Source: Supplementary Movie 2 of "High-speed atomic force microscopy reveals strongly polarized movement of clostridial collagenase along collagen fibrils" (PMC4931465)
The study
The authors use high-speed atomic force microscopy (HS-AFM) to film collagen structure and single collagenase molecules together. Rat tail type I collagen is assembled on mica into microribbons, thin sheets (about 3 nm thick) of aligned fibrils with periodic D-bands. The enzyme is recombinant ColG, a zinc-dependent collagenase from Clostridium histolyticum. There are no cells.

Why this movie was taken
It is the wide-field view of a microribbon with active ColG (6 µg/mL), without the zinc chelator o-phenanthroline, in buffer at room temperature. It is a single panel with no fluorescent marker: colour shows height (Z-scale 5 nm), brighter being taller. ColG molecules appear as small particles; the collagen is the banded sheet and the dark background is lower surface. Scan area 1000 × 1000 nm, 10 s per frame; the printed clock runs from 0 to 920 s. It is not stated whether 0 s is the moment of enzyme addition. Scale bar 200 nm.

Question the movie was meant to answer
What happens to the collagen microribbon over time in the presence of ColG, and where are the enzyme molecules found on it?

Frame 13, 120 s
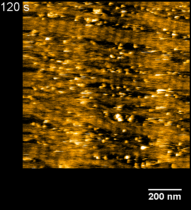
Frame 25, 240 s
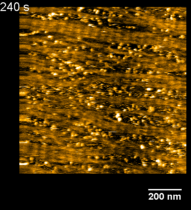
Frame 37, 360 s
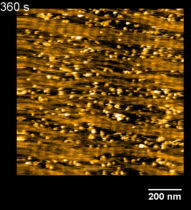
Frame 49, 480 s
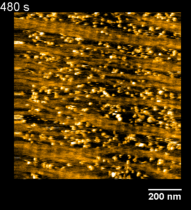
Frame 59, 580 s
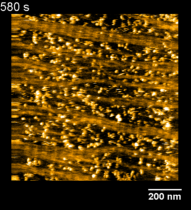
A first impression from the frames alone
A second bright particle stays put for minutes, then shifts along its lane as the collagen strip beneath it is consumed. Seen: a bright particle is clear by about 100 s and keeps nearly the same offset from the stationary pair to about 470 s. Between about 490 and 600 s it appears several tens of nm closer to the scan-start side and nearer the pair's fibril. It then rests again to about 780 s. From about 810 s a bright particle lies partly back toward the old place. The pair and its fibril do not move this way, so simple drift does not explain the shift, although scan distortion could add some. The notes do not mention this particle, and its move overlaps the break-up of the strip under it. Inference: it could be an aggregate carried by a recoiling or shortening collagen strip, a multi-enzyme cluster released when its anchor was cut, or slow enzyme travel. Being tall, it is one of the few objects followable at 10 s per scan. Its identity is weakest near 390 s, where it dims, and after 800 s.

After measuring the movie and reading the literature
A bright speck shifts and partly returns
One unusually tall speck on a dissolving collagen sheet stays for about 14 minutes, shifts about 40 nanometres and later moves most of the way back along the fibril; the cause was not identified, and tall specks also move tens of nanometres on collagen filmed without enzyme.

What could not be tested comes first. Nothing in a height image identifies this particle, and the paper's chelated-enzyme movie lasts only 62 s, so the cause of the shift is unknown. What follows concerns one particle in one movie.

The motion is real. As ColG clears a collagen sheet, a tall particle appears at frame 9 and is followed to the end. Relative to the bright pair it creeps about 17 nm in each direction over 450 s, moves about 36 nm along the fibril axis at 540-600 s, rests until about 780 s, then moves back about 28 nm. The trace is unbroken in a kymograph. Its height helps to keep its identity: it is among the three tallest objects in 52 of 85 frames, though it dims in five and touches neighbours around the main shift. The striped fibrils on either side stay within half a pixel across the main shift, and an injected shift is recovered. For the return only the upper fibril is a clean reference; the degrading lower one gave a one-stripe mismatch that I read as aliasing. The reader's timing needs correcting, since the shift begins near 540 s, and the particle is clearest at the end.

The suggested link to strip consumption is not supported, but the test is weak. Collagen signal dips at the old site just before the shift and at the new site around the return, which favours the idea. Yet it was equally low earlier without movement, recovers later, and the lane as a whole does not change at the step. A single travelling enzyme is very unlikely: the paper gives a stay of about 4 s, against about 14 min.

Collagen without enzyme is the only long comparison. In Movie 1, 6 of 8 tracks of tall particles move 30 nm or more, two of them checked by eye. So displacement of this size does not require digestion. The comparison is imperfect: the rest-shift-return pattern was not found there, two of the three longest tracks spread less than the target at 100 s, drift was not checked, the buffer differs, and one particle sits on moving fibrils. The supplement describes slow globular particles without enzyme, but also says that such particles on ribbons with MMP-1 failed to move.

I judge an inert, slowly mobile particle most likely, at about 62%, with an enzyme cluster (13%), carriage by collagen (12%) and a hand-over between particles (9%) still open. It is a further, longer-followed case of a kind of particle the authors already report. A 15-minute chelated-enzyme movie at this field size would separate these.

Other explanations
(1) Carried by a recoiling or rearranging collagen strip (about 12%). For: collagen-level pixels at the old site fall from 0.30 (frames 41-49) to 0.15 (50-54) just before the shift, and at the new site from 0.36 (71-79) to 0.20 and 0.11 (80-93) around the return; Movie 1 has a particle on moving fibrils; the paper reports fibril rearrangement. Against: old site was equally low (0.18) in frames 9-20 without a shift and rose to 0.48 by 87-93; whole-lane level is flat, 0.26-0.35 from frame 9; simple recoil does not predict a return. The measure is contaminated by enzyme particles and n = 1, so this is weak evidence both ways.
(2) Multi-enzyme cluster, moving or released (about 13%). For: arrives during imaging, tall; multimers can be nearly immobile on collagen (PMC3164694). Against: no identity marker, no unidirectional run.
(3) One particle handing over to another (about 9%). For: it touches neighbours in frames 60-63 and a brighter peak lies within 22 px at frame 62; dim frames 31, 40, 45-46, 66. Against: no step above 18.5 nm, and it stays tall through both moves.
(4) Drift or scan distortion (about 3%): flanking fibrils do not shift at 540-600 s; it could feed the slow creep. The pair may have been the alignment template, so its stillness is not independent.
(5) Single ColG (about 1%): reported stay about 3.8 s and D 66-88 nm2/s on collagen, against about 840 s and about 1 nm2/s.

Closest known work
PMC4931465 (opened, source) is nearest: slow globular particles on collagen without enzyme, MSD to 30 s. Left as new: one particle followed for 14 min with a rest, shift, rest and partial return; that is one instance. PMC3164694 (opened): MMP-9 homodimer immobile on collagen while monomers diffuse; different enzyme, fluorescence. PMC2886829 and PMC9228586 were found in searches but not opened, and nothing is claimed from them.

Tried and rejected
2-D patch registration gave one-stripe mismatches and was replaced by stripe profiles with an injected-shift control, which still failed on the degrading lower fibril for the return. Compression blocking as origin of the stripes: rejected. First Movie 1 tracker locked onto scale-bar text; many Movie 2 tracks in a check are stuck at the mask edge (y = 189); both discarded. Timing of collagen loss against the steps: ambiguous. Searches found no matching report of recoil on microribbons or slow collagenase clusters.

